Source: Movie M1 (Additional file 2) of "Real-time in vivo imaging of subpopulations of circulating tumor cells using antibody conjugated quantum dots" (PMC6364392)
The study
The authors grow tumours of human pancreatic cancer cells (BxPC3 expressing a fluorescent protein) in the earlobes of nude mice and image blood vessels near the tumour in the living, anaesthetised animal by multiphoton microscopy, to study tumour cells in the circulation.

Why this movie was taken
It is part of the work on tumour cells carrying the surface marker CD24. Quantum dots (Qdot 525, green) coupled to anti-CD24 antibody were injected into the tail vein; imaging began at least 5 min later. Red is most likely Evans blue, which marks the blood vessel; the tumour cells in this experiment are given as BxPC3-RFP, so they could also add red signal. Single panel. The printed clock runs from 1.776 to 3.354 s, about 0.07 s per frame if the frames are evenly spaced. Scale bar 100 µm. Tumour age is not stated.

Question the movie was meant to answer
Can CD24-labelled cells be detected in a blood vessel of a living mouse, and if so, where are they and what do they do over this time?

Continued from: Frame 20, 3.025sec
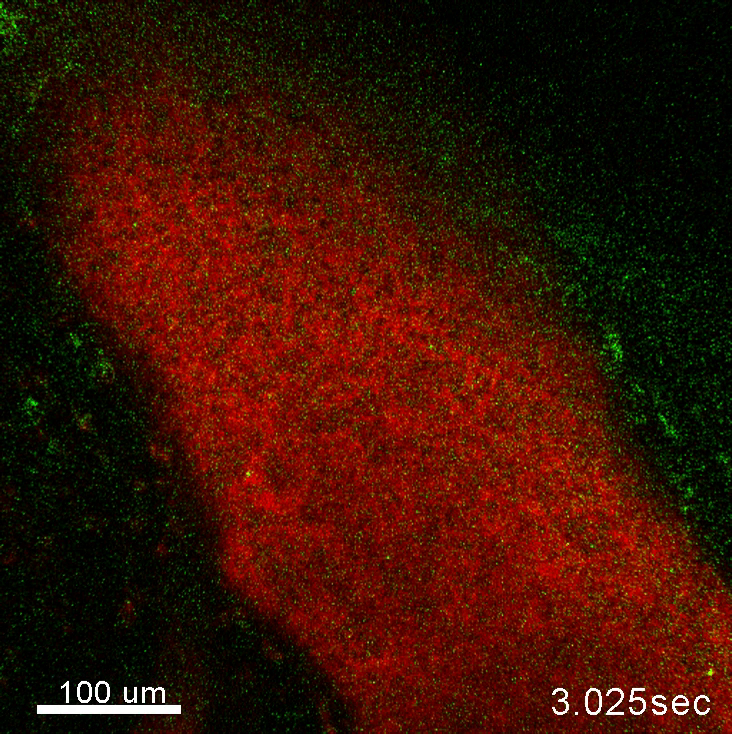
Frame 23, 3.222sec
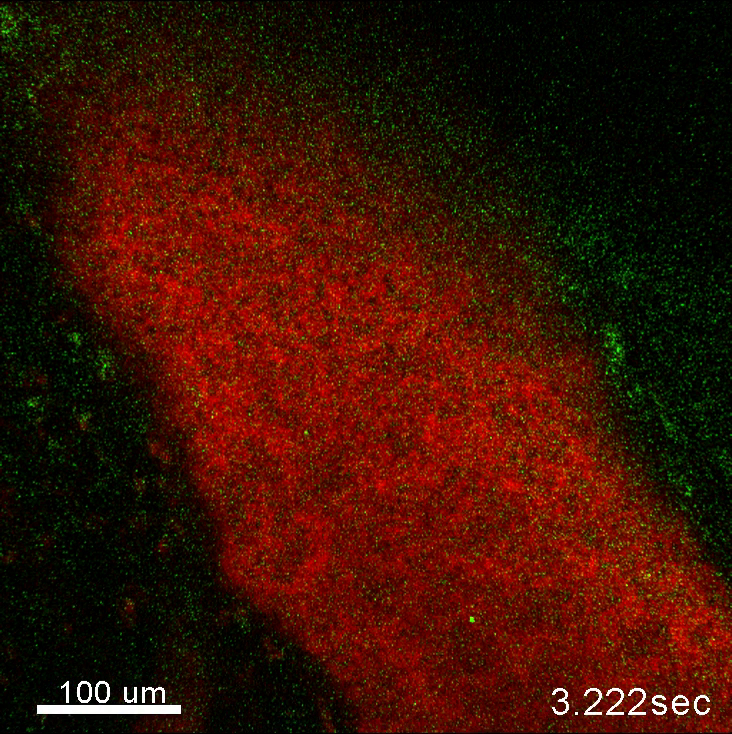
The blood is flushing several small CD24 candidates through the vessel at once, and their speeds suggest laminar shear. In the last 66 ms, two midstream particles each advanced about 50 µm (nearly 0.8 mm/s), one of them brighter and newly arrived from upstream. The upstream particle noted at 3.025 s, now about 40 µm inside its wall, advanced about 42 µm (0.6 mm/s). The dyed plasma agrees: its pattern shifts about 45–55 µm around midstream and about 30 µm nearest that wall.

The spot 35 µm inside the opposite wall was drifting, not adherent: it had shifted about 30 µm along the vessel by 3.156 s, more slowly than the others, and now has at most a faint counterpart further on. That is what drag near the endothelium predicts, although depth could also contribute. One repeated image again makes speeds averaged over the full interval unreliable.

No particle shows capture by the wall. At roughly 2–5 µm, fragments or conjugate clumps remain likelier than whole tumour cells.

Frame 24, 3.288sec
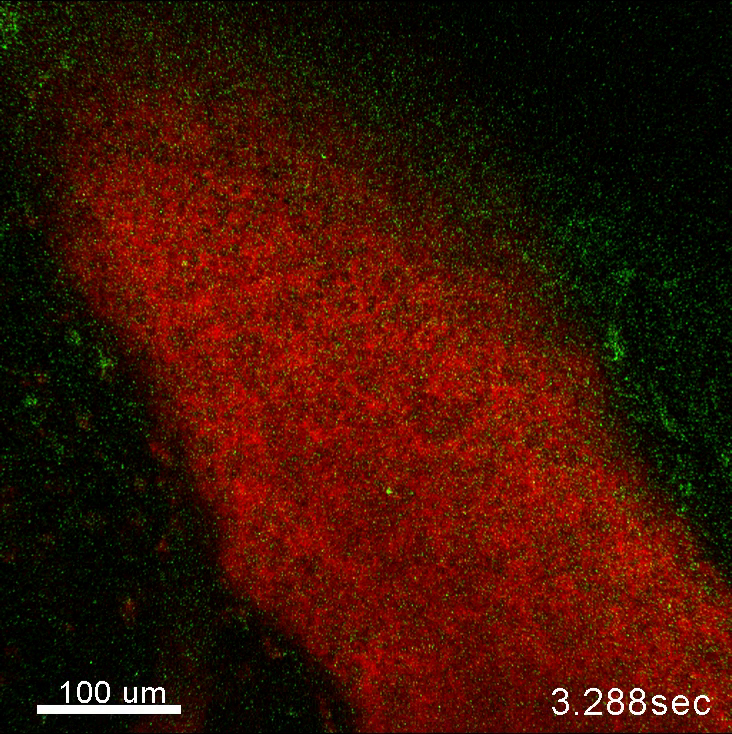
The blood keeps carrying the brighter CD24 candidate along midstream, and an apparent doubling of its pace is probably not a real surge. Its likely counterpart lies about 105 µm downstream, parallel to the wall, which would mean 1.6 mm/s over 66 ms. The previous step was 50 µm, and similar jumps have followed repeated images, so a missing image would bring the speed back to about 0.8 mm/s. A true acceleration, or a different particle, cannot be excluded.

The fainter midstream particle and the one 40 µm inside the wall have no convincing counterparts. Nothing remains at their old positions, so neither stuck there; the optical plane may have lost them. Another tiny spot at the diffuse vessel border is a single sighting.

The brighter candidate shows no sign of tethering to the endothelium, and at 4–5 µm it still looks more like a fragment, conjugate clump or grazed cell than a whole tumour cell.

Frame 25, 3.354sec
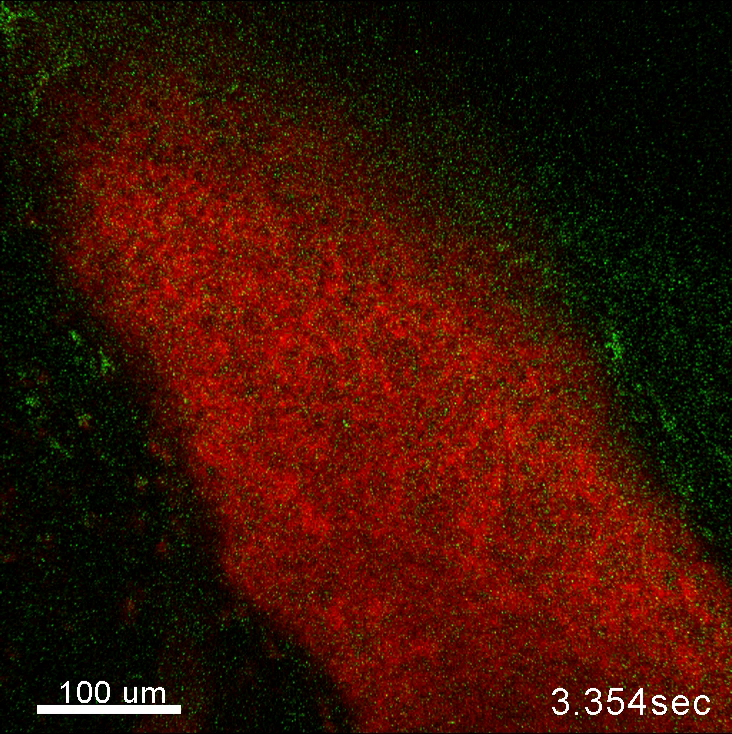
The blood is still carrying the brighter CD24 candidate along midstream, and its pace now argues against the apparent surge. It has advanced about 55 µm in 66 ms, parallel to the wall, at roughly 0.8 mm/s. That matches its speed before the 105 µm jump, so a missing image explains the jump better than a true acceleration. The particle is now slightly elongated, perhaps from tumbling or a changed slice through the optical plane, and remains about 4–5 µm across. The tiny spot at the diffuse border is gone from its place, so it was not firmly held there.

Over the whole movie, the vessel carries small CD24-labelled candidates along one direction at about 0.5–0.9 mm/s, with no visible rolling or arrest on the endothelium. About 1.6 s is too short to exclude rare adhesion. Their small size, and a label that is not specific to tumour cells, leave whole circulating tumour cells unproven; fragments and conjugate clumps remain possible.

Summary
A wide vessel, about 250 µm across and probably a vein or dilated tumour-associated vessel, carries dyed plasma and blood cells past a pancreatic tumour. The dyed plasma pattern shows the flow directly: about 0.7–0.9 mm/s in the core and 0.4–0.6 mm/s near the walls. Material in the blood that binds the anti-CD24 quantum dots travels with the stream unless the endothelium captures it. At 1.776 s no discrete candidate is visible. From 1.841 to 1.973 s the blood probably carries one small particle at the speed of the core plasma. A brighter one, perhaps already present upstream at 1.841 s, crosses most of the field from 1.973 to 2.630 s. A fainter, slower particle follows nearer one wall from 2.236 to 2.630 s and is probably last seen at 2.696 s. More small particles pass from 2.696 s onward, and the last clear one is still moving midstream at 3.354 s. From about 2.7 s the plasma moves some 15% more slowly than before. All the tracked particles move in the same direction, nearly parallel to the wall, at about 0.5–0.9 mm/s. Repeated recorded images, each followed by a double-sized jump of particles and plasma alike, make single steps less reliable than averages. None visibly rolls or stops. Particles that vanish probably leave the optical plane or field, because nothing remains where they were.

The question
The movie answers this partly. Discrete quantum-dot-positive particles can be detected in the blood of the living mouse. They lie inside the lumen, mostly well away from the endothelium, and drift with the flow. The clearest evidence is the brighter particle at 1.973, 2.104, 2.170, 2.236, 2.433 and 2.499 s, with the slower one beside it at 2.433 and 2.499 s; the midstream particle at 3.222–3.354 s supports it. The movie does not show that they are CD24-bearing tumour cells. Most are 2–8 µm across, no tumour-specific signal can be separated from the vessel dye, and there is no control for binding specificity. About 1.6 s is too short to exclude rare adhesion.

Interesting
Several particles pass in 1.6 s. Circulating tumour cells are usually rare, so many of these may be fragments, conjugate clumps or labelled host blood cells. I am moderately confident that they are not all whole tumour cells. Tumour-free mice, an isotype-matched conjugate, and a spectrally separate tumour reporter with a nuclear dye would test this.

Blood near the walls travels more slowly than the core, both in the dyed plasma and in the particles: the leading pair separates from about 142 to 156 µm between 2.433 and 2.499 s. I am confident that this is laminar shear, which other work also finds as roughly parabolic profiles in smaller rat retinal vessels (PMC4465795). Some midstream particles move more slowly than the plasma around them, probably because they ride nearer the vessel's roof or floor. Fast line scans at several depths would test that. These speeds imply a low wall shear rate, roughly 10–20 per second, where adhesion might be easier; longer imaging with P-selectin blockade could test that.

The small slowing after 2.7 s could follow breathing, the heartbeat or a change in downstream resistance. I am fairly confident that it is real but not of its cause; longer recording with an electrocardiogram and breathing trace would tell.

Quantum-dot-channel patches beside the vessel hold their places, to within about 3 µm, throughout. They could be autofluorescence, collagen, or leaked conjugate, perhaps taken up by macrophages. I am confident that they are stationary but not of their source. Imaging before injection, spectral separation and macrophage labelling would distinguish these.

